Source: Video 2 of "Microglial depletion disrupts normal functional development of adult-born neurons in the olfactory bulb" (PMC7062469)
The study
The authors ask whether microglia, the brain's resident immune cells, take part in the development of adult-born granule cells, neurons added to the olfactory bulb in adulthood. They use live imaging and drug depletion of microglia.

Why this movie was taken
To view microglia and neurons together in an undepleted brain. A CX3CR1-GFP heterozygous mouse has GFP-labelled microglia (green); adult-born granule cells carry dTomato from a lentivirus (magenta), injected about 4 weeks earlier (32 days for this field). Imaging is in vivo two-photon, through a cranial window, of dendrites in the external plexiform layer. Single panel, about 75 µm wide; scale bar 25 µm. If it is the time series, images are single planes 3 min apart, over a stated 48 min; no clock is printed.

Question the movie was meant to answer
How are microglial processes positioned relative to the dendrites and spines of adult-born granule cells, and does this change over time?

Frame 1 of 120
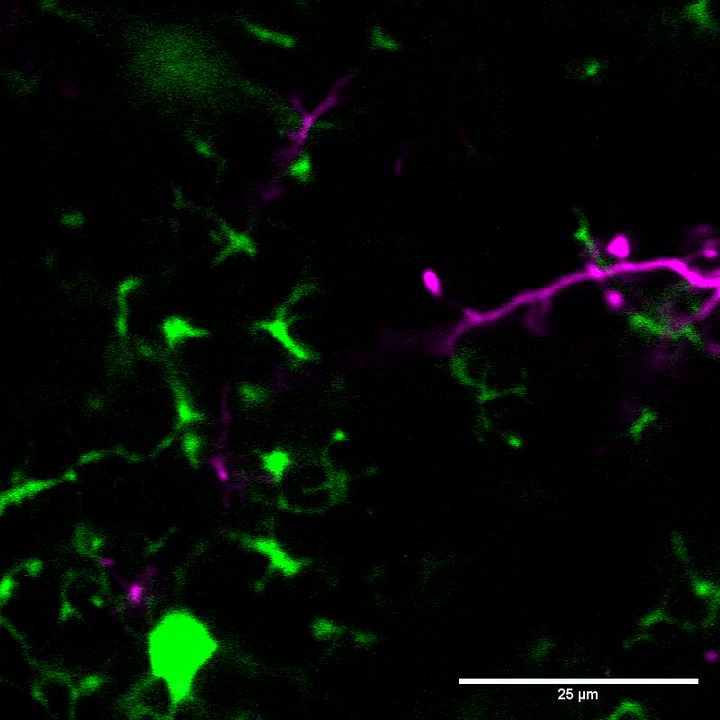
Microglia, reported by CX3CR1-GFP, share the external plexiform layer with dendrites of dTomato-labelled adult-born granule cells. Granule cells lack axons; from other work, their large spines form reciprocal synapses with mitral and tufted cells, receiving glutamate and returning GABA. At about 32 days, these neurons are still refining their connections. Resting microglia elsewhere keep their somata in place while extending and retracting processes within minutes, using actin to sample the tissue. The movie asks whether that sampling reaches granule cell dendrites and spines.

The microglia look ramified, as expected of surveying cells: one compact soma, about 7 µm across, lies in focus, another probably sits out of plane, and thin branched processes spread between them. Many appear as fragments because the optical section cuts through them. Some arc around dark spaces, perhaps skirting unlabelled neurites. One granule cell dendrite bears bulbous spine heads up to about 2 µm wide; one seems detached, probably because its neck is too thin or dim to see. A microglial process meets this dendrite near a spine base, and others lie beside its branches, while other spines have no process nearby. At two-photon resolution this shows proximity, not proven contact, and one frame cannot show motion.

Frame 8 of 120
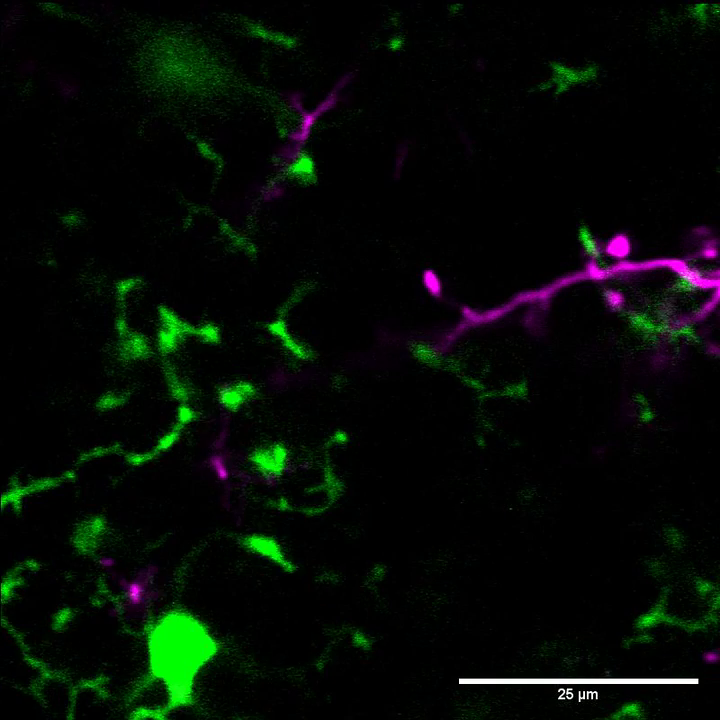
Microglia are remodelling their processes while their cell bodies and the neurons stay in place, which is what surveillance looks like. The in-focus soma and the dTomato-labelled dendrites and spines keep nearly the same positions and outlines, so this is the same depth seen at a new time, as in a time series with about 3 min between images, and not the next plane of a z stack.

Beneath the spiny dendrite's fading end, a microglial branch that curled toward it now ends in a broad tip about 4 µm further along, beside the dim dTomato signal there, while a side-branch tip below is gone. Elsewhere a small spot gives way to a branched process, and a stub beside a long process disappears. Actin assembly and disassembly probably drive this, though tips can also cross the focal plane.

The process near the spine base stays but loses its thin outer end, and GFP signal now reaches the dendrite near its branch point. Proximity is thus partly retained and partly renewed, with no visible spine response.

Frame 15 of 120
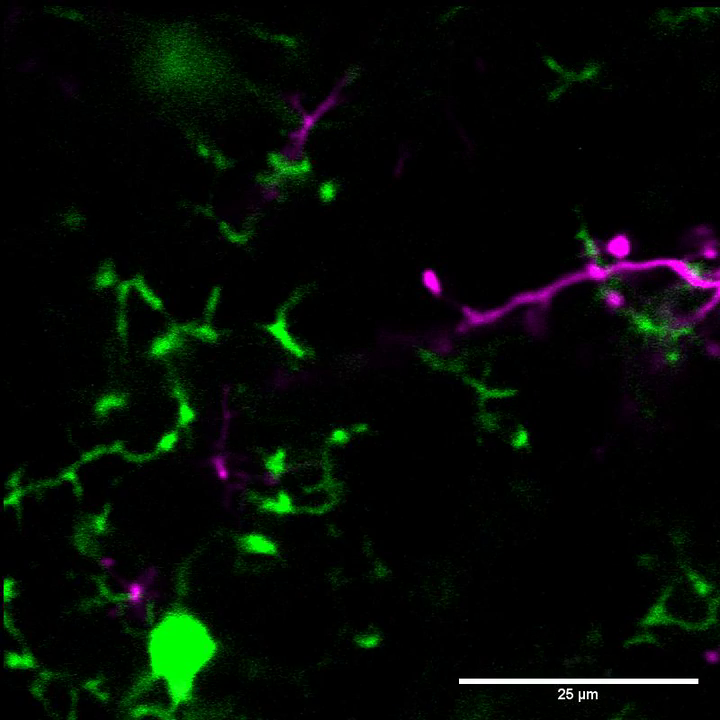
The microglia keep their main branches but rebuild the outer twigs, so each cell samples new tissue from a stable scaffold. Over what is probably another 3 min, the long beaded process to the left keeps its course while its far branches are rearranged. One sends up a side twig about 4 µm long, roughly 1-1.5 µm/min, which fits actin-driven surveillance elsewhere. A nearby bulb vanishes, but a thin dTomato neurite beside it becomes more visible, so slight focal drift may contribute.

Contacts with neurons appear brief and uneven. The broad tip beneath the dendrite's fading end has thinned, while a bright tip appears lower in that arbor. The process at the spine base stays and its thin outer end returns, so the earlier loss was temporary or focal. Beside the upper dendrite fragment, a compact bulb gives way to a branched process across its lower end. Near the soma, a twig now reaches a dTomato-labelled spot. The bright spines look unchanged, so these encounters have no visible structural effect yet.

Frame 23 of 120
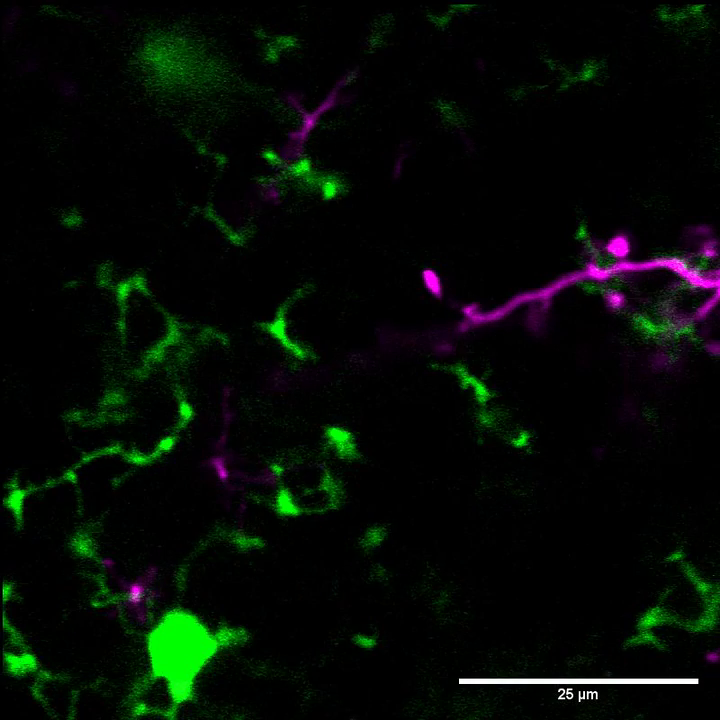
The microglia withdraw some twigs while extending others, and the spiny dendrite itself begins a small protrusion. Over probably 3 min, the roughly 4 µm side twig that rose in the last interval disappears, meaning it retracted about as fast as it grew or left the plane. A stubby protrusion about 3 µm long appears at the flank of the in-focus soma, and the process arching from that soma ends in a thin, dim tip where a bright bulb lay.

Proximity to neurons differs by site. Beneath the dendrite's fading end, the side twigs are lost, leaving a compact, thicker branch. At the upper dendrite fragment, the branched process becomes beaded and extends toward a neighbouring bulb. The process at the spine base persists in all four sampled frames, as does the newer overlap near the soma, so "brief" in my last note was too general.

At the fading end, near the foot of the detached-looking spine, dTomato brightens into a knob with a stub about 1 µm long. This is probably a filopodium, because the companion z stack shows nothing like it at neighbouring depths. The nearest microglial branch lies about 6 µm away, so contact in this plane did not start it. The bright spine heads keep their shape.

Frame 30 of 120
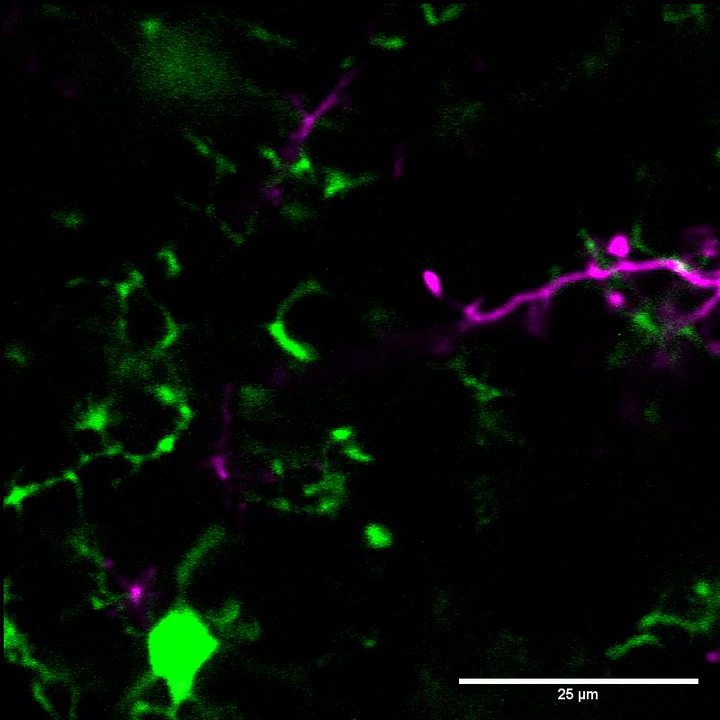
The microglia keep shifting their reach between neuronal sites, gaining contact area at one while giving it up at another. Over probably 3 min, the process at the spine base persists and a second thin twig appears on the other side of the same bulbous spine, so GFP-labelled processes now flank its head. The spine keeps its shape, so whether the microglia are drawn there or arrive by chance is open. At the dendrite's fading end, the dTomato-labelled stub lengthens to a hook nearly 2 µm long, a neuronal change with no microglial process touching it in this plane.

Elsewhere the microglia pull back. Beneath the fading end, the branch thins and its bright lower tip is gone. Near the soma, the overlap with the dTomato-labelled spot weakens, so that contact is less durable than I suggested. The process arching from the soma loses its far tip and becomes shorter and thicker, consistent with retraction gathering cytoplasm into the shaft, or with a shift into focus. Beside the upper dendrite fragment, a bulb sends out a pointed tip about 3 µm long toward a small dTomato neurite, without reaching it.

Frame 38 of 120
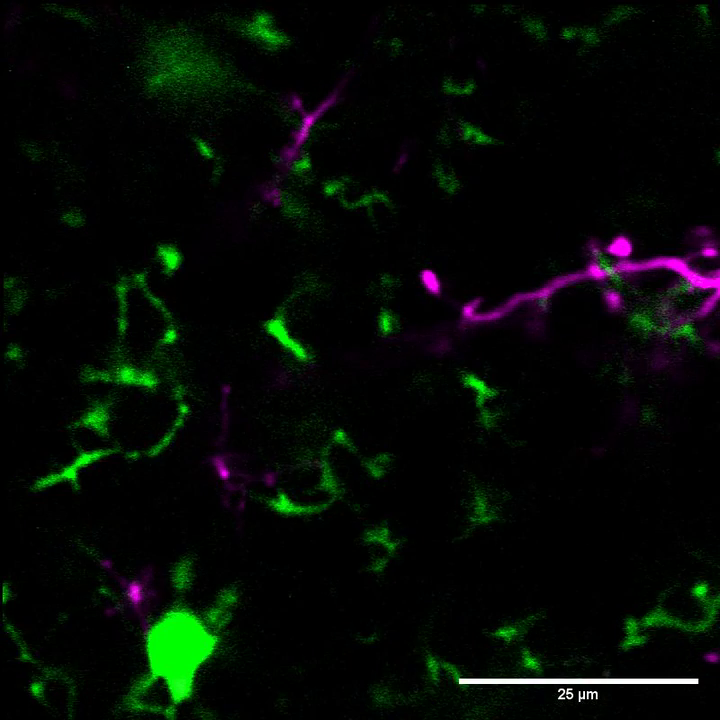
The microglia are giving up several reaches toward neurons while building others, and most encounters seen here are short. Over probably 3 min, the long beaded process loses its far end, and the thin branch descending from it toward the dTomato-labelled spot near the soma shrinks to a stub, leaving almost no overlap there. The process arching from the soma shortens by about 4 µm, which supports retraction.

At the bulbous spine, the second twig is gone, so the flanking lasted under about 6 min. The original process loses its outer end, but GFP signal now crosses the dendrite at the spine's base toward a spine below. The bulb near the upper dendrite becomes a wavy process about 6 µm long that misses the small dTomato neurite, arguing against directed pursuit. The brightest spines keep their form, while the hook at the dendrite's fading end reaches about 2 µm, so the neuron is remodelling its own surface as well.

Fine dTomato side branches sharpen in some places and fade in others, so slight focal drift probably exaggerates this turnover.

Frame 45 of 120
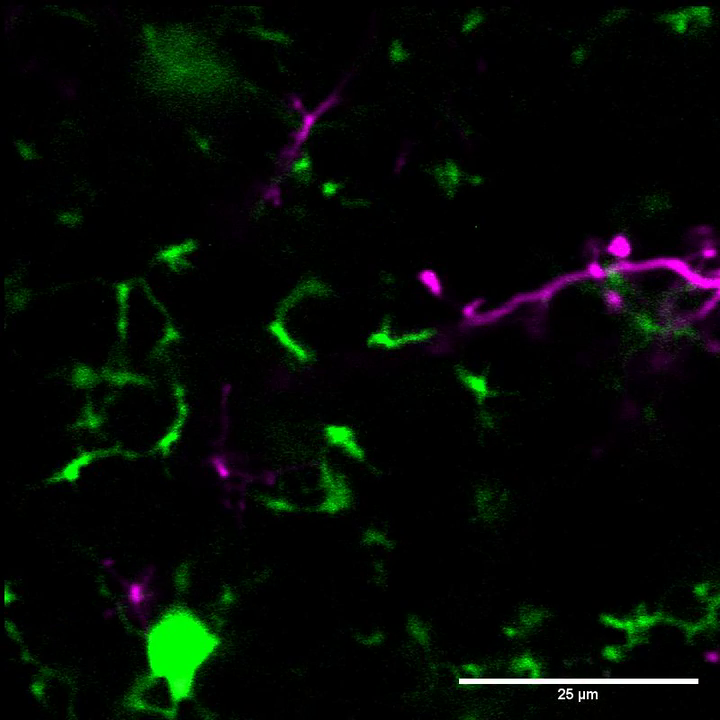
The microglia shift their sampling again, extending one arm toward the spiny dendrite while pulling in another near the upper dendrite. Over probably 3 min, the small GFP-labelled bulb below the detached-looking spine head becomes a branched process about 7 µm long, whose tip has advanced roughly 4 µm to the dim, out-of-focus dTomato signal at the dendrite's fading end. Actin-driven growth could do this at about 1.3 µm/min, though part of the arm may have entered the focal plane. The tip is still about 4 µm from the dendrite's hooked protrusion, which stays about 2 µm long.

The wavy process near the upper dendrite collapses to a compact bulb with a faint remnant, suggesting that it was a short-lived probe. Protrusions from the in-focus soma also shrink, while the soma stays put.

At the bulbous spine, GFP signal no longer clearly reaches up beside the head but overlaps the dendrite and lies just below it, beside the lower spine. This site stays occupied as its geometry changes, and the bulbous head keeps its shape. The detached-looking head broadens slightly at its free end, without a process touching it.

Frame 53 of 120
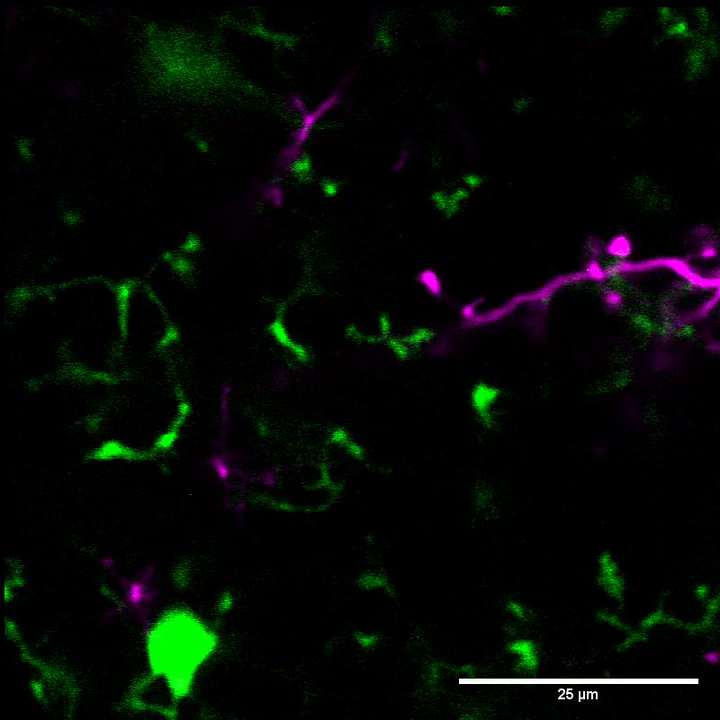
The microglia hold their newest reach toward the spiny dendrite while reshaping the arm that made it. Over probably 3 min, the thick bulb behind that tip gives way to several thin, knobby branches about 9 µm across, as if cytoplasm gathered there had spread into new twigs. One branch still ends at the dim dTomato signal, so this encounter outlasts one interval.

Other processes withdraw. The long beaded process pulls its bright lower end back about 4 µm, keeping a swollen tip, as expected if cytoplasm collects during retraction. The branch beneath the dendrite's fading end loses its twigs and rounds up. The thick arbor between them thins to fine strands, while a process about 5 µm long appears far below the dendrite.

Most dTomato-labelled structures barely change, so focal drift alone is unlikely to explain this turnover, though tips may cross the plane. The dendrite's hook persists with a thinner tip, and the detached-looking head grows a small point. At the bulbous spine, the strand from beneath the dendrite now crosses to the gap under the head and touches its lower edge in the image, with the head unchanged.

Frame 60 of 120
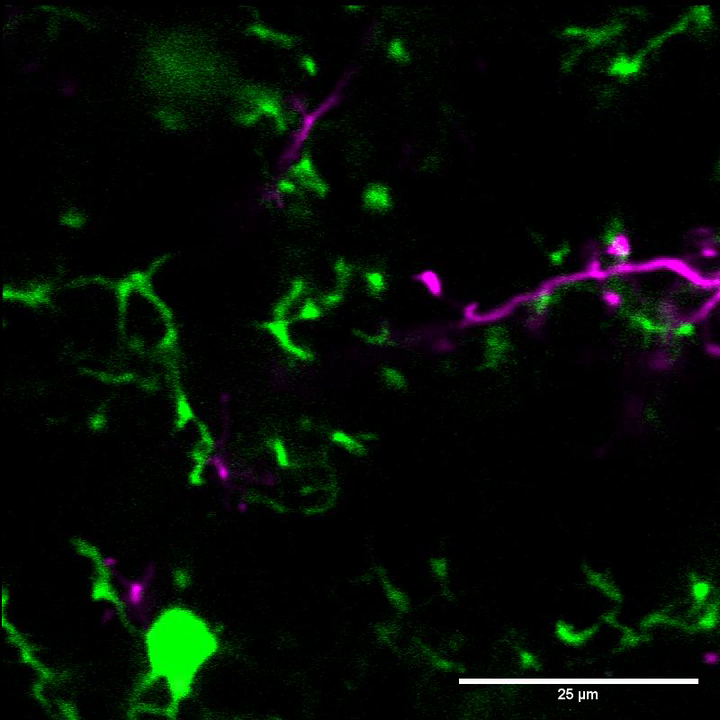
The microglia have swung much of their reach toward neurites, including one they had left. Over probably 3 min, the long beaded process loses its leftward swollen arm, about 8 µm long, and sends a branched end to the small dTomato neurite beside it. Near the in-focus soma, a process about 12 µm long now runs past the dTomato-labelled spot, so microglia can revisit a site. Beyond the bulbous spine, where only fragments lay before, a thick branched arm more than 10 µm long appears.

At the bulbous spine, the strand that had reached its lower edge now overlaps the head and extends above it. The spine stays in place, but overlap hides part of its outline, and axial blur prevents calling this engulfment. The detached-looking head's point lengthens to about 0.7 µm, while the dendrite's hook shortens to about 1 µm. Both may be short-lived filopodia; no microglial process touches either in this plane.

The arm at the dendrite's fading end shrinks to a faint twig, while new GFP patches appear along the dendrite's underside. Some fine dTomato neurites fade, but the dendrites still match the same depth, so focal drift probably explains only part of this unusually wide turnover.

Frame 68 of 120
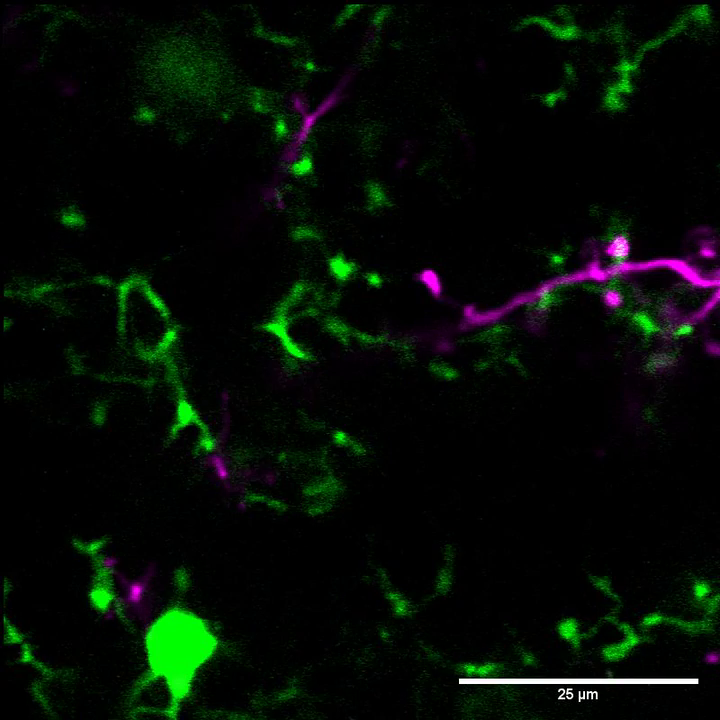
The microglia keep revisiting the same dendrites with different twigs, so a site can stay sampled although individual contacts are short. Over probably 3 min, the arbor beside the dendrite's fading end loses its bulb and sends out an arching process that reaches the dim dTomato signal again; part of it was already visible as a fragment, so growth and movement into focus may both contribute.

The long beaded process loses its lowest stretch, about 4 µm, yet its swollen tip still abuts the small dTomato neurite. Higher up, its branches now appear to close a loop around a dark space, perhaps an unlabelled neurite, though overlap within the optical section could mimic this. At the upper dendrite, a branched process contracts to a compact bulb against the shaft.

GFP signal still overlaps the bulbous spine's head, so this association outlasts one interval. The head remains in place without clear shrinkage, which gives no sign of removal.

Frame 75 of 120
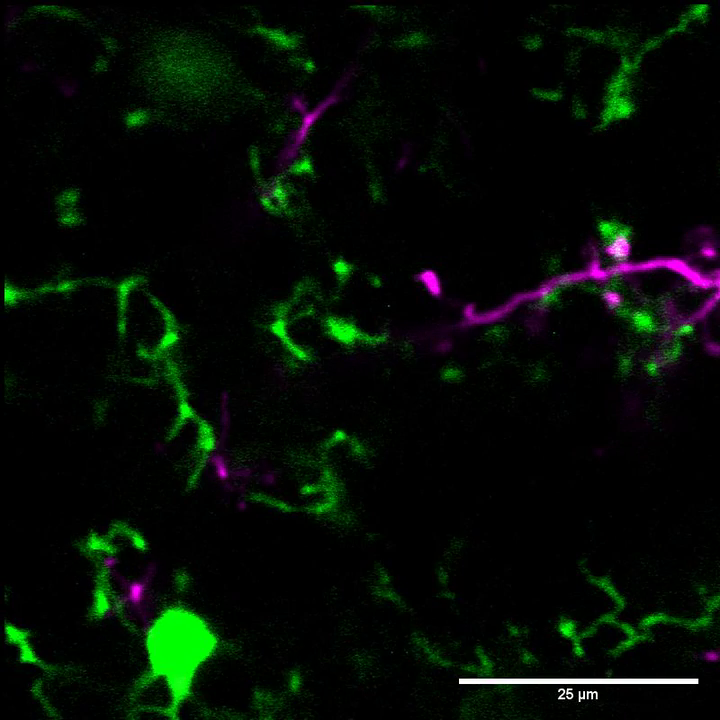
The microglia build up their coverage at the bulbous spine and the upper dendrite while withdrawing from the spiny dendrite's fading end. Over probably 3 min, the faint GFP signal above the bulbous spine becomes a thicker cap about 3 µm wide that still overlaps the head, so this association has lasted through three sampled frames. The head stays in place. The spine below looks smaller and partly overlapped by GFP, but overlap or slight focal drift could explain that without real shrinkage.

At the upper dendrite's lower end, a microglial process forms a ring about 3 µm across over a faint dTomato spot. It may be wrapping a neurite, but nothing shows uptake.

The arching process pulls back about 3 µm from the fading end and its bulb swells again, as if cytoplasm returned to it. The long beaded process extends a twig about 5 µm long past the small dTomato neurite rather than along it. Its loop now looks open, so the closure I described was brief or due to overlap.

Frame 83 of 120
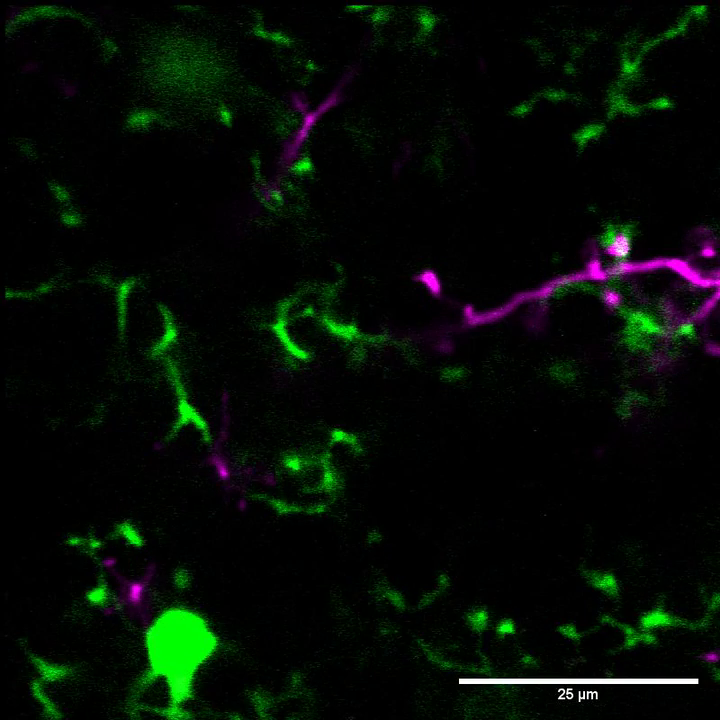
The microglia again exchange one neuronal encounter for another: they thin out near the soma and the upper dendrite while reaching back toward the spiny dendrite. Over probably 3 min, the swollen arm at its fading end slims and extends a faint tip about 3 µm into the dim dTomato signal, as if its cytoplasm had moved into the new reach.

The long beaded process loses its swelling and the roughly 5 µm twig beyond the small dTomato neurite, so that probe was short-lived. The process beside the dTomato spot near the soma breaks into a bulb and short fragments, through retraction or by leaving the plane. The ring at the upper dendrite dims by about half but keeps its curved outline, so a process still borders that neurite.

At the bulbous spine, the cap becomes thinner and splits around the top of the head, while the overlap on the head stays as strong as before, in its fourth sampled frame. The head persists, and the spine below remains distinct without further shrinkage. Even this longer-lasting association therefore shows no sign of spine removal.

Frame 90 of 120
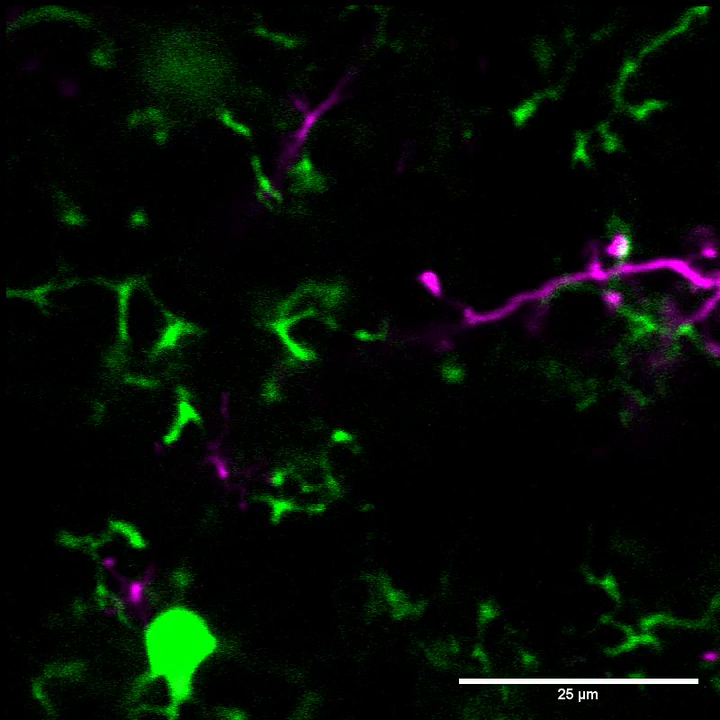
The microglia draw back the cap from their longest-lasting association but concentrate along one side of the spine head. Over probably 3 min, the GFP-labelled cap at the bulbous spine shrinks to a dim patch, and the overlap leaves one half of the head while brightening over the other. The half that is uncovered shows the head in place at nearly its earlier size, and the spine below also persists, which argues against engulfment or removal during this roughly 12 min encounter. The microglial patch beneath the dendrite spreads finer strands.

Other arms change partners. The long beaded process withdraws the leg that abutted the small dTomato neurite by about 2-3 µm and thickens its opposite leg, as if cytoplasm moved between branches. The shaft above it breaks, by thinning or leaving the plane. The arm at the dendrite's fading end also pulls back, leaving a short fragment. At the upper dendrite, the process bordering the lower end brightens again into a sharper loop. Meanwhile, a bulb in the arbor beyond the small neurite now lies about 2 µm closer to its faint side branches, and near the soma a thin process again runs past the dTomato spot.

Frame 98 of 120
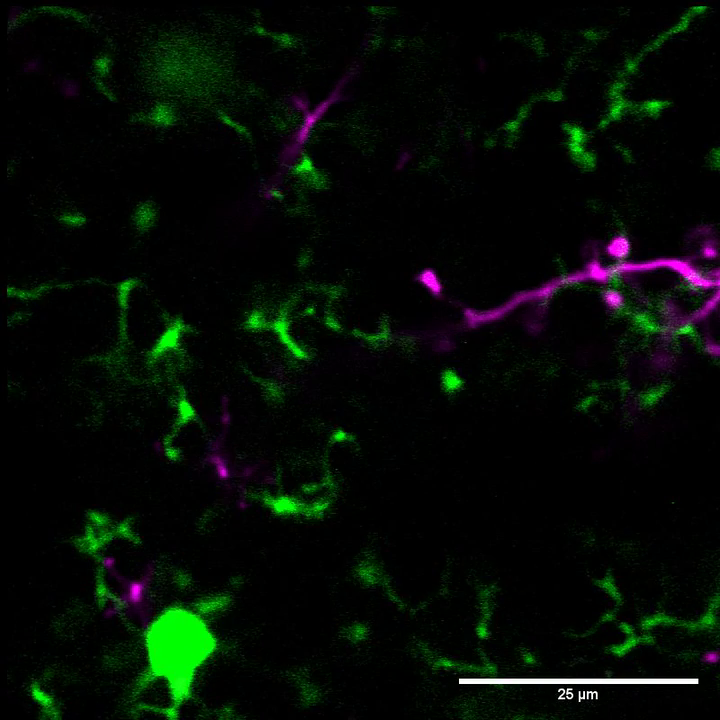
The microglia largely release their longest-held spine head and leave the spine in place. Over probably 3 min, the bright GFP-labelled overlap at the bulbous head drops to about a quarter, leaving a thin, dim strand that still crosses the neck and one side of the head, and the cap fades to a trace. The head is round and still bright, and the spine below also persists. After about 12 min of strong overlap, this looks like a withdrawing or thinning process rather than removal of the spine, though later effects remain possible.

Elsewhere, the arm beside the dendrite's fading end sends out a knobby branch that reconnects with the isolated fragment there. In the arbor beyond the small dTomato neurite, one bulb vanishes while the lower branch thickens, its tip close to a faint side branch. The in-focus soma grows a stubby protrusion about 4 µm long, and the hooked process above it becomes a branched cluster, while the thin process past the dTomato spot persists.

At the upper dendrite, the loop that had bordered its lower end for three sampled frames shrinks to a small spot.

